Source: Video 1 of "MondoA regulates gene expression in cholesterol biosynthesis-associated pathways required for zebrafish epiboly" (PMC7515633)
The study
The authors ask whether MondoA, a transcription factor of the glucose-sensing Mondo pathway studied mostly in adult animals, has a role in early vertebrate development. They lower its production in zebrafish embryos with a morpholino, an antisense oligonucleotide that blocks translation of mondoa, normally injected into the yolk at the one-cell stage. Embryos treated this way are called morphants.

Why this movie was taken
It is part of the basic description of mondoa knockdown, comparing live embryos over time. Left panel: a wild-type embryo. Right panel: a mondoa morphant. Both are in brightfield, with no fluorescent marker, so grey levels show only how light passes through the tissue. Lateral view, animal pole at the top; at this age a cap of cells, the blastoderm, sits on top of the large yolk cell. Filmed at 26°C, 2.1 min between frames; no clock is printed, and the exact starting age and morpholino dose are not given for this movie. Scale bar 65 µm.

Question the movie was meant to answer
How do the shape and tissue movements of the two embryos compare over time?

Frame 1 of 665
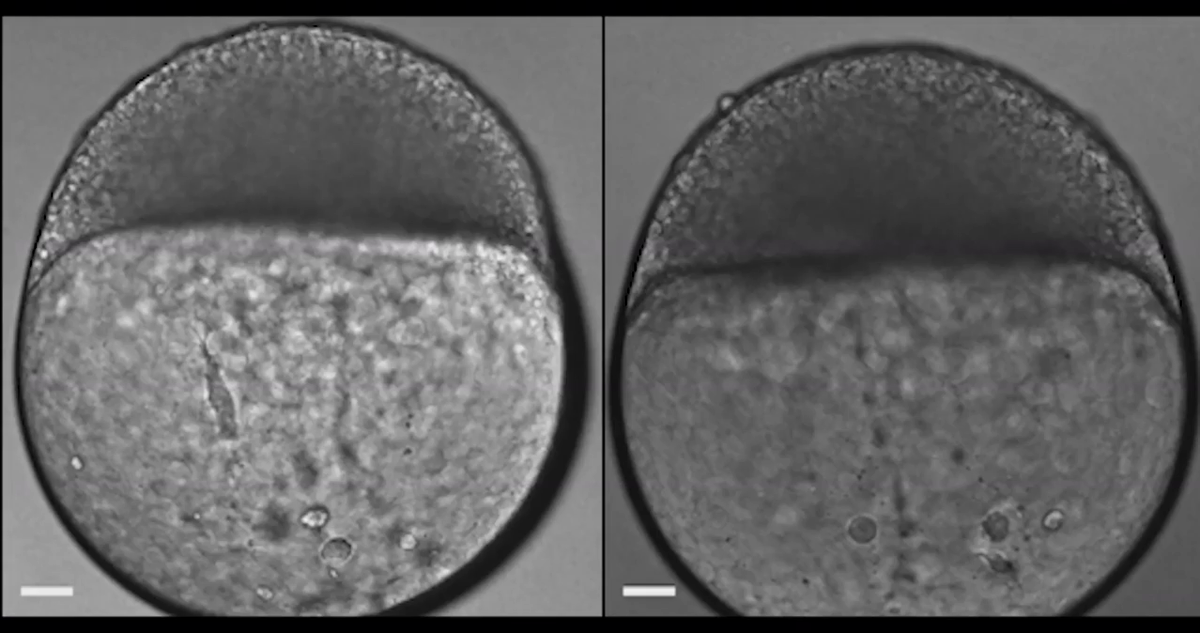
Each embryo is a blastoderm of thousands of small cells sitting on one giant yolk cell, and both appear to be at the late blastula stage (roughly oblong to sphere), just before epiboly. The blastoderm still forms a thick cap whose floor is nearly flat across the yolk, and only its rim reaches down the yolk's shoulder. The yolk has not yet domed up into it. The cap is dark because light scatters through its many cell layers, and individual cells resolve only near its edge.

From other work, the cap comprises an epithelial enveloping layer over loosely packed deep cells. Beneath it lies the yolk syncytial layer, where marginal cells have fused with the yolk cell; none of these layers separates clearly here. In normal epiboly, deep cells intercalate radially, thinning the cap, while the syncytial layer, through yolk microtubules and an actomyosin band, helps draw the blastoderm over the yolk toward the vegetal pole.

MondoA, with its partner Mlx, couples glucose metabolites to transcription. The knockdown asks whether these movements need it. So far, wild type and morphant match in overall architecture, so the morphant has built a blastoderm through cleavage, perhaps helped by maternal protein that a translation blocker would spare.

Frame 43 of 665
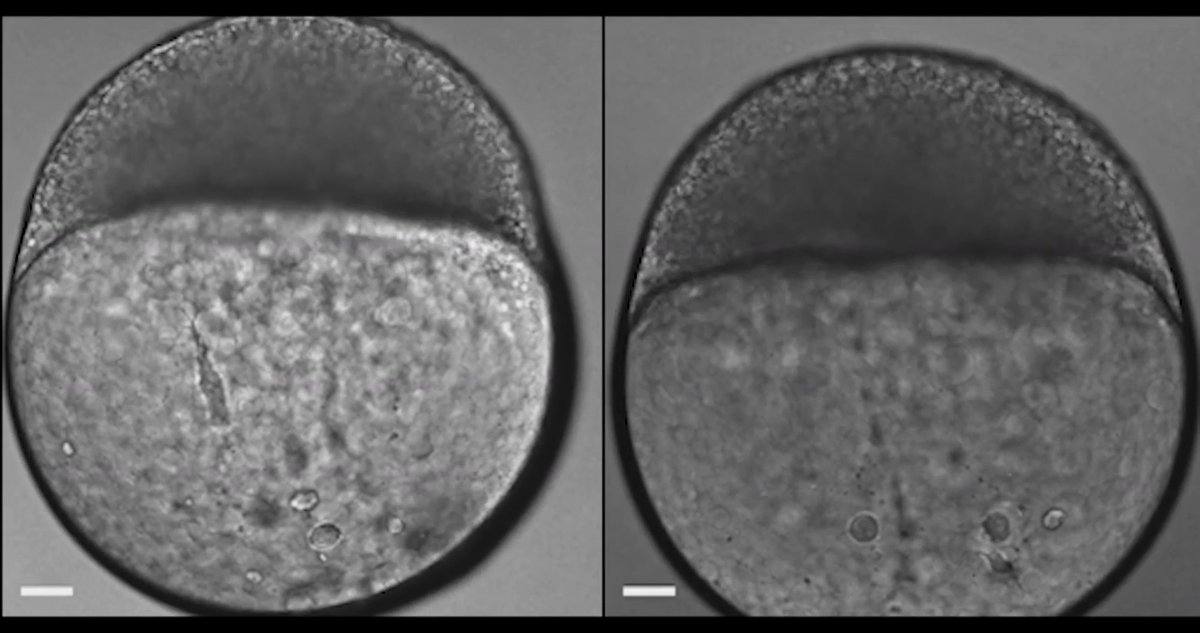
Both embryos are still just before epiboly, or barely entering it: over about 24 minutes neither blastoderm margin visibly advances along the yolk. The wild-type yolk surface has become slightly more convex beneath the cap, rising a little more than the upward drift of the whole embryo, so doming may be starting. The morphant's yolk surface stays close to flat. Its cap is still thick, with no clear spreading. These differences are too small to call a delay.

In normal embryos, doming occurs as deep cells intercalate radially and the surface layer expands, letting the yolk push upward (PMC5364273). Here the deep cells are hidden in the opaque cap, so intercalation cannot be followed. Division and transcription may be continuing unseen.

At 26°C development runs slower than at the standard 28.5°C, so a wait of this length before doming fits embryos that began near sphere stage, as I proposed. So far, MondoA knockdown has not visibly destabilised the blastoderm.

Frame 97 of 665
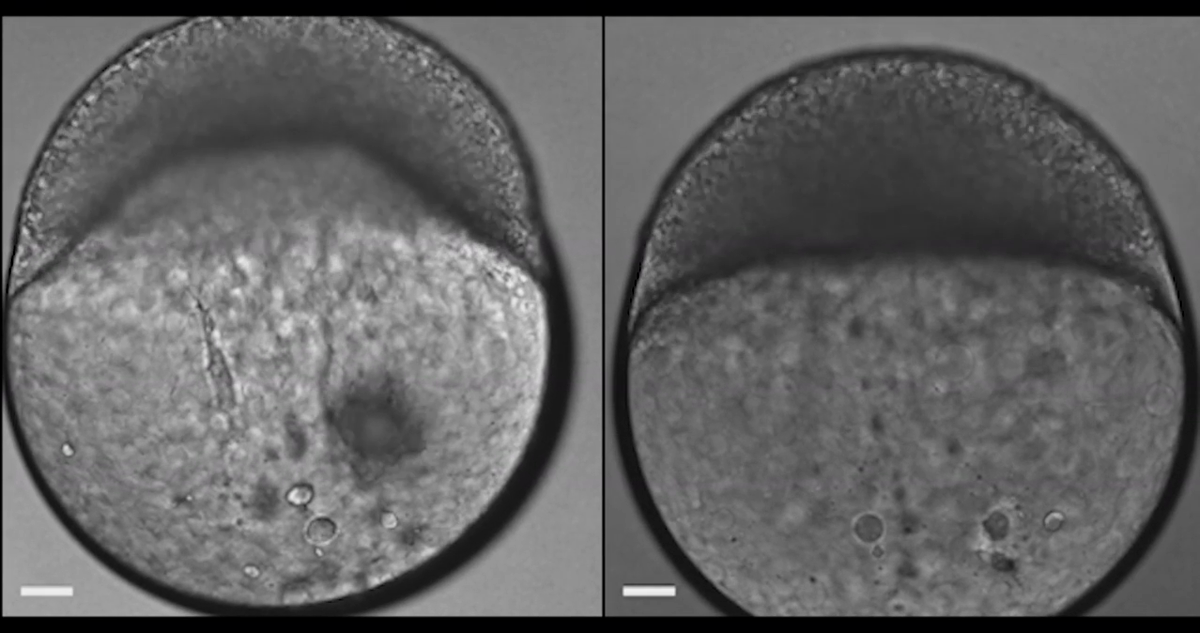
The wild-type embryo is now doming, the first step of epiboly, while the morphant has barely begun. In the wild type the yolk cell bulges up into the blastoderm over roughly the last 25 of these 30 minutes. Its crest rises about 70-75 µm beneath an animal surface that lies at the edge of view, so the centre of the blastoderm thins by about a third. The margin creeps only slightly vegetalward, so reshaping precedes real spreading.

The morphant's yolk surface rounds a little at its flanks, but its cap stays almost as thick as before. The small difference noted earlier has become a clear lag.

Other work attributes doming to active expansion of the surface cells, which lowers tissue surface tension and also triggers radial intercalation of the deep cells beneath (PMC5364273). Reduced MondoA could impair either, or act through the yolk cell; brightfield cannot distinguish them. A slightly younger morphant or general slowing would look similar, so whether the morphant catches up matters.

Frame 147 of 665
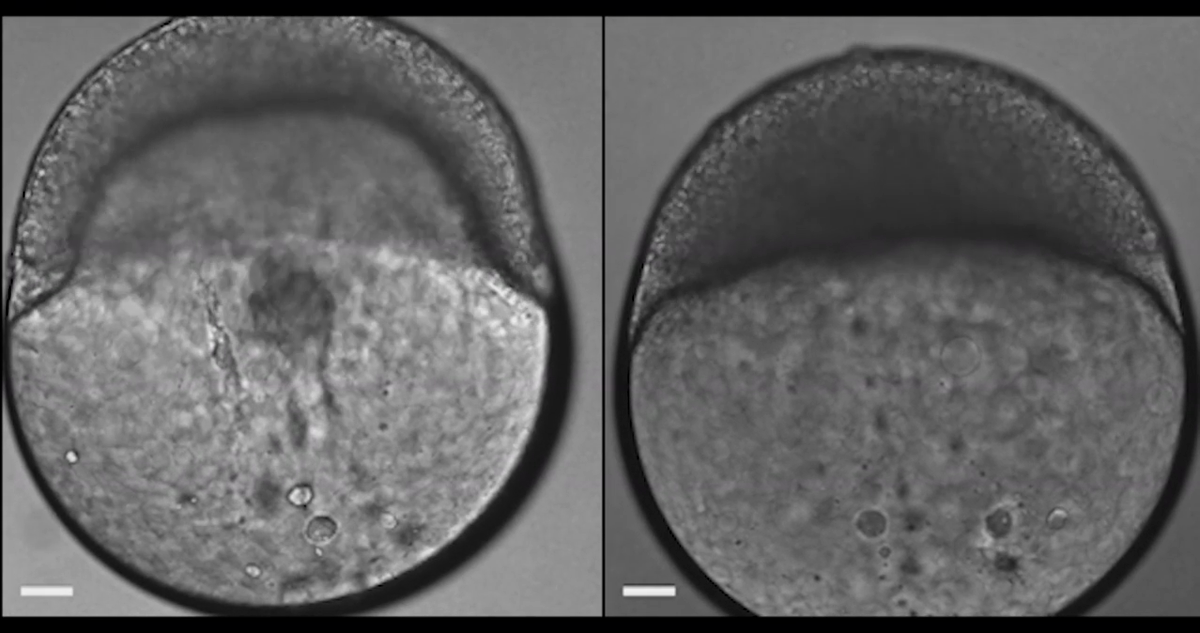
The wild-type blastoderm moves from doming toward early spreading. Over these 28 minutes the yolk crest rises about 40-50 µm more, with steeper flanks, turning the cap into a thinner inverted cup of nearly even thickness. Its margin descends only about 20-35 µm, so cells are still mainly rearranging within the cap. The likely cause is continued radial intercalation of deep cells under an expanding surface layer, though neither is resolved. By shape it is at or past 30% epiboly, and this pace fits normal development at 26°C.

The yolk flows as well as bulges: long fissures in its upper half shift animalward by about 15-25 µm while inclusions near the vegetal pole stay put. A drift of the whole embryo would carry both, so yolk from beneath the margin is probably streaming into the dome. Other work describes this animalward yolk movement as part of doming (PMC2652113).

The morphant has now begun doming: its yolk surface rises about 15 µm beneath a still thick cap while the margin barely moves. Doming is therefore late or weak rather than abolished, and the gap is widening. Low MondoA could act through cell rearrangement, yolk-layer function or overall pace.

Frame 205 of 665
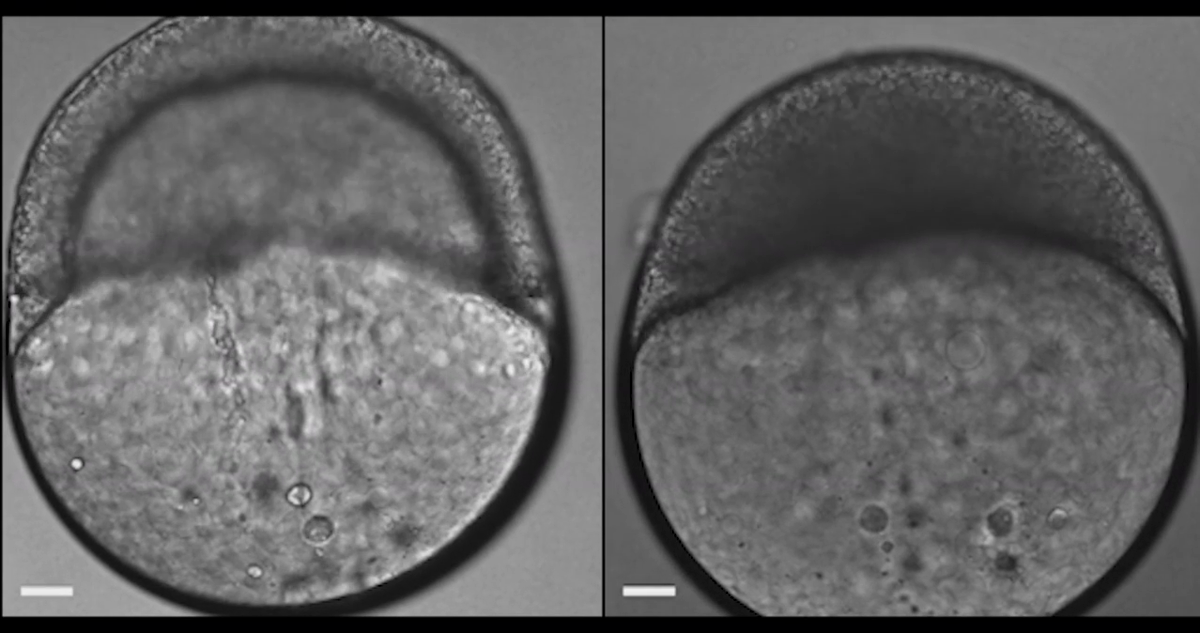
The wild-type embryo moves from doming into spreading, while the morphant lags far behind. Over about 32 minutes the wild-type yolk crest rises only another 35 µm or so, a little more slowly than before, and its blastoderm keeps thinning into an even cup. Its lateral margins descend about 40-50 µm, bringing them to about halfway down the embryo, so coverage is probably near 50%. The yolk syncytial layer is probably now adding its pull to continuing deep-cell intercalation, though neither is resolved. Fissures in the upper yolk move another 20-25 µm animalward, so yolk still feeds the dome. A dark band sharpens along the near-side rim. Marginal cells may be accumulating there, but a shadow crossing behind the embryo also darkens it, so I would not call it a germ ring.

The morphant's cap stays thick and dark. Its visible lower boundary rises only about 10 µm and its margin descends no more than about 15 µm. Doming therefore continues, at roughly a third of the wild type's present pace. Since the gap keeps widening, a simple age offset becomes less likely, but very slow development remains possible.

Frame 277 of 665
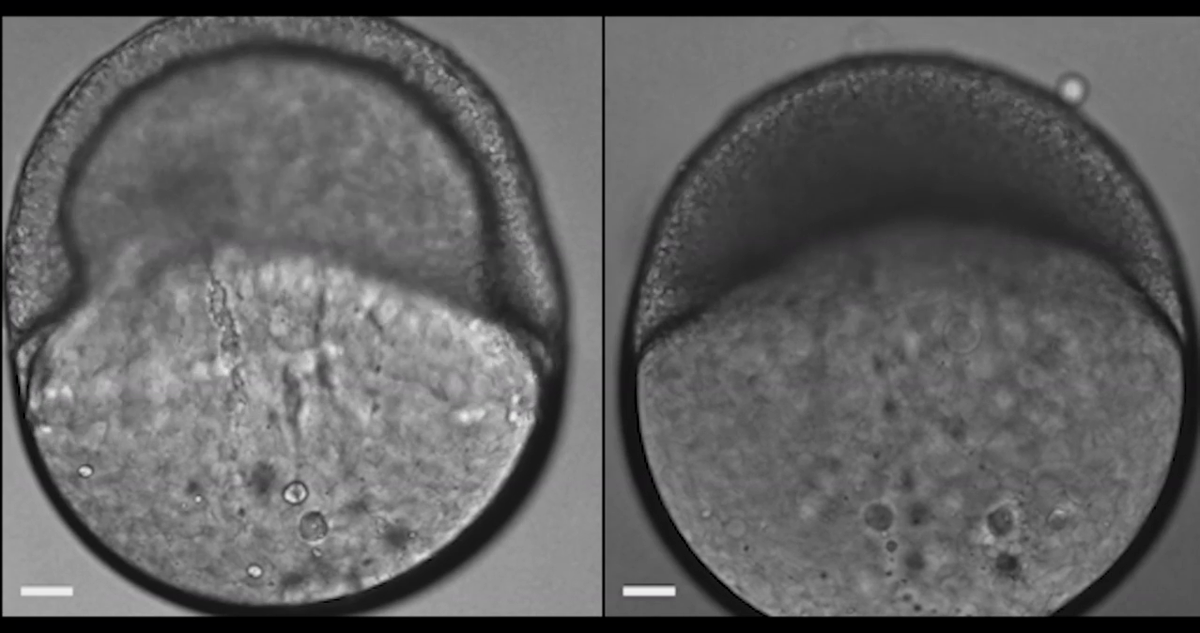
The wild-type embryo keeps thinning its blastoderm while its margin starts to reshape. Over about 40 minutes the yolk crest rises about another 30 µm, so deep cells are probably still intercalating. Late in the interval the yolk narrows into a waist beneath the rim, clearest on one flank, where the blastoderm wall thickens inward. About 2.6 h after the start, at 26°C, a normal embryo should be near germ-ring and shield stage, so this is probably marginal cells gathering in a germ ring, perhaps the shield on the thicker side. Tension in the yolk layer's actomyosin band could also pinch the yolk; internalising cells are not resolved. The near-side rim moves vegetally by only about 20 µm, while yolk fissures beneath it move about 25 µm animalward, so yolk still streams into the dome as tissue spreads.

The morphant changes little: its visible lower cap boundary rises only about 20 µm, its margin stays nearly in place, and the cap remains thick and opaque. It still looks coherent, favouring severely slowed epiboly over tissue breakdown. The wild type is keeping a normal pace, so the temperature does not explain the lag.

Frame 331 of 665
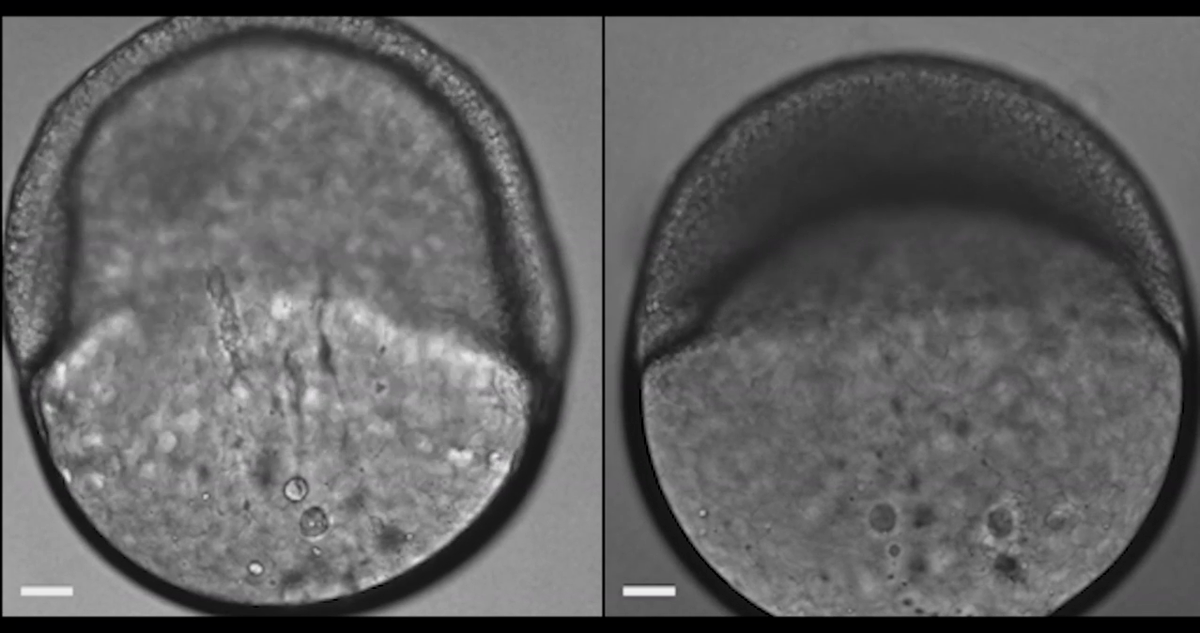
The wild-type embryo has moved from mainly doming to true spreading. Over about 30 minutes its near-side rim advances vegetally by roughly 45 µm and the flank margins descend too, putting coverage near 60%. Vertical fissures in the yolk move about 20 µm the opposite way, while vegetal inclusions hardly move, so tissue and near-surface yolk slide past each other rather than the embryo tilting. The crest rises only another 15-20 µm while the animal wall thins. Pull from the yolk syncytial layer probably now matters more, with intercalation supplying thinner, wider tissue. The wall stays thicker at the rim, compatible with a germ ring.

The morphant's yolk dome has risen about 65 µm since the start, nearly what the wild type gained in its first half hour of doming. Most of this interval's 20 µm comes in one step: between consecutive images the dome jumps and a near-side rim appears. In the next image one flank is pinched inward by about 15 µm, then mostly relaxes. Vegetal inclusions stay put and equally sharp, arguing against roll or refocusing. A brief marginal contraction is likely. In zebrafish mutants with precocious constriction of the yolk-cell actin network, similar abrupt movements precede marginal constriction (PMC2652113).

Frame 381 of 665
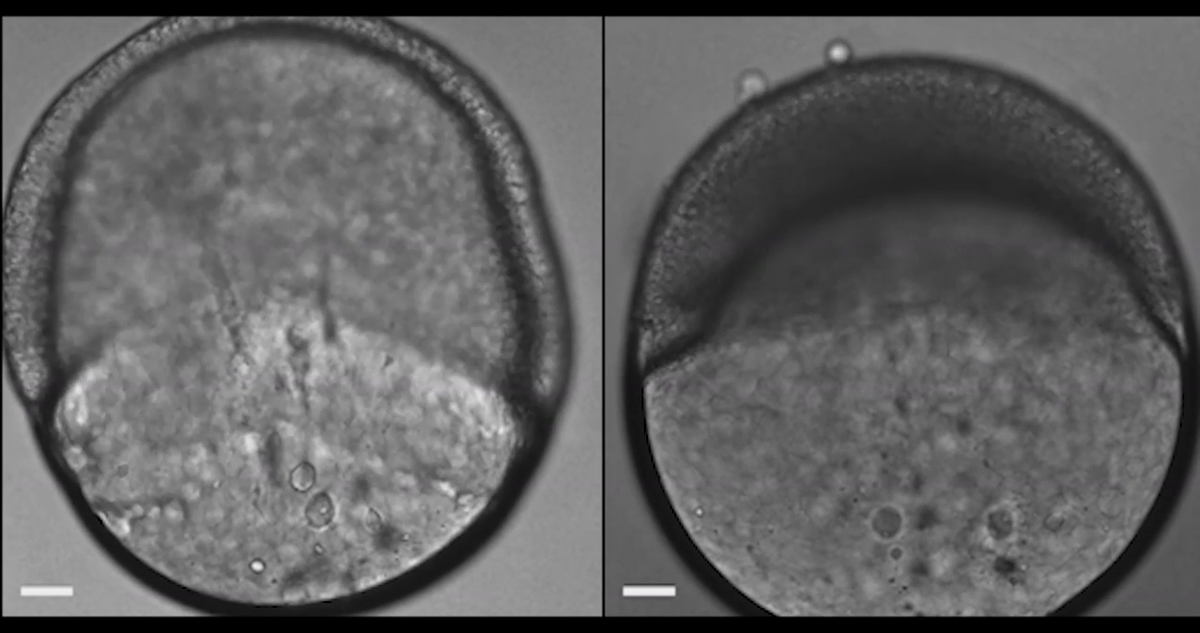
The wild-type embryo continues epiboly, now spreading more than doming. Over about 28 minutes its flank margins descend roughly 40-60 µm onto a narrowing part of the yolk, while the crest barely rises. Both flank walls thin as they spread, including the one that earlier thickened inward; that does not argue against a germ ring, since tissue is being stretched over a larger area. Deep cells are probably still intercalating as the syncytial layer draws the rim down.

The near-side rim looks almost stationary, but the yolk fissures beneath it shift animalward by about 30 µm and the rim partly covers them, so the tissue still advances relative to the yolk. A transverse crease, with bright granules along it, runs well vegetal of the thick rim. It may mark the edge of the thin surface layer or of the yolk syncytial layer, leading the deep cells.

The morphant advances little: its yolk dome rises only about 15 µm and its margin barely moves, and its cap stays thick. Early in the interval one flank pinches inward again in a single image and relaxes, a second, weaker twitch. Two rounded bodies appear at its animal surface, perhaps shed cells, though similar bodies drifted past earlier; the sheet remains intact.

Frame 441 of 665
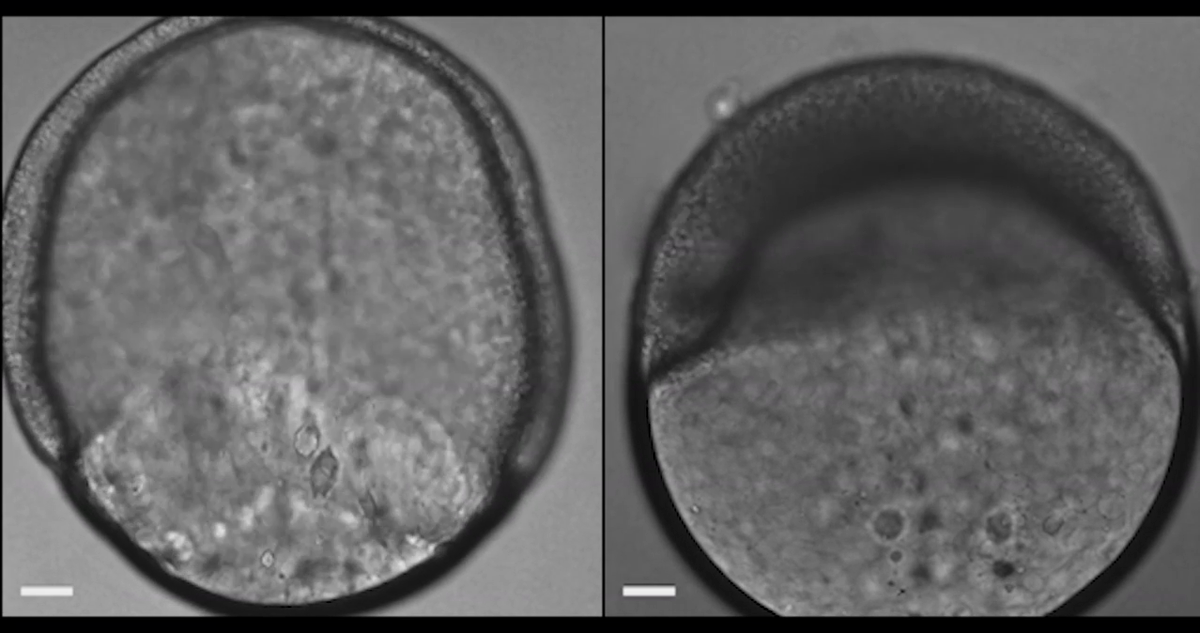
The wild-type embryo has carried epiboly clearly past halfway, with its margin now on the narrowing vegetal part of the yolk and coverage near 75%. Over about 34 minutes the flank margins descend roughly 50-60 µm and the near-side rim about 75-90 µm, with the rim becoming uneven, while the crest barely rises further. The large yolk inclusions move about 50 µm animalward and become more pointed along that axis, so the yolk is deforming as tissue passes over it; simple rolling would not reshape them. Other work describes yolk flow during epiboly and actomyosin flow toward the margin, and either could contribute. The transverse crease travels vegetally ahead of the thick rim, so it may mark the leading edge of the surface layer, or of the yolk syncytial layer and its contractile band.

The morphant remains thick-capped, its flank margins descending at most about 20 µm. One flank now bulges inward, giving its yolk a waist like the wild type's much earlier, which fits severe slowing. One surface body leaves view, with no visible breach.

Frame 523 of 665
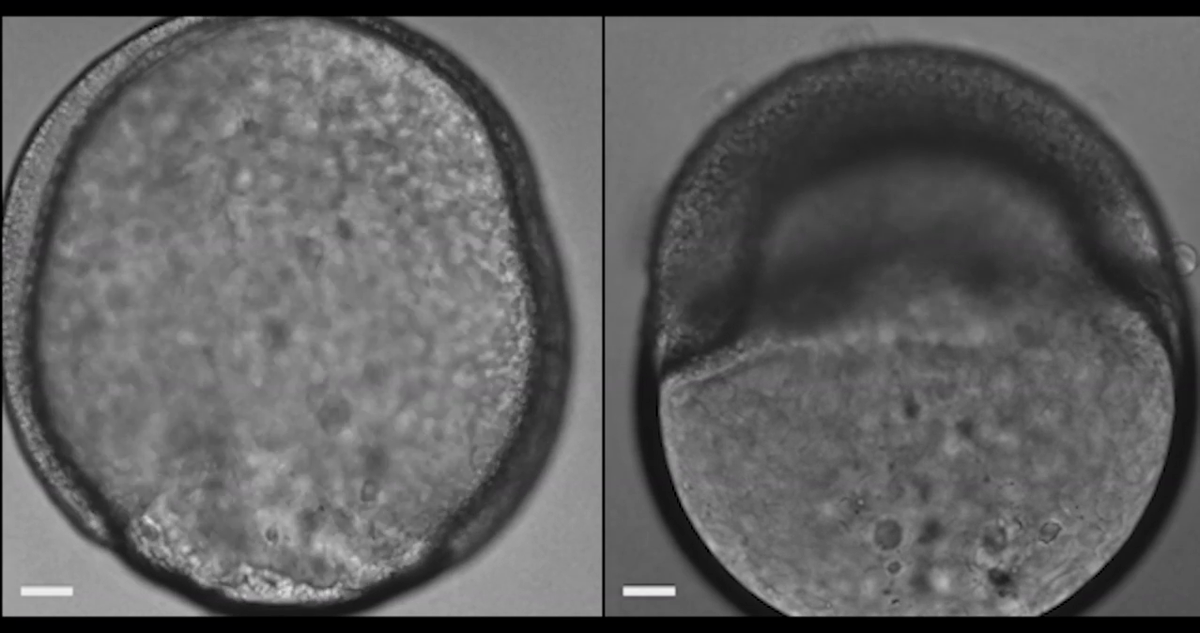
The wild-type embryo is driving epiboly toward yolk closure, with coverage perhaps 80-90%. Over about 46 minutes its flank margins descend roughly 100 µm, somewhat faster than before, and converge past the equator around a shrinking cap of exposed yolk. From other work, the actomyosin band in the yolk syncytial layer can pull by circumferential shortening here, as well as by friction against flowing actomyosin. The yolk inclusions move about 70 µm animalward and blur as the rim passes over them, so yolk and blastoderm still move oppositely. One flank wall stays thicker than the other, perhaps reflecting dorsal convergence, but no axis is resolved.

The morphant reshapes without spreading. Its yolk dome steepens and rises roughly 20 µm relative to the animal surface, and both flanks now bulge inward, yet its margin barely descends. The embryo narrows by about 15 µm at the rim and a crease begins on one flank, so marginal tension may be present but unproductive; accumulating deep cells could also explain the bulges. Thickening without advance points beyond uniform slowing toward a selective weakness in epiboly. The rim seen here is that of the opaque deep cells; the thin surface layer may lie elsewhere.

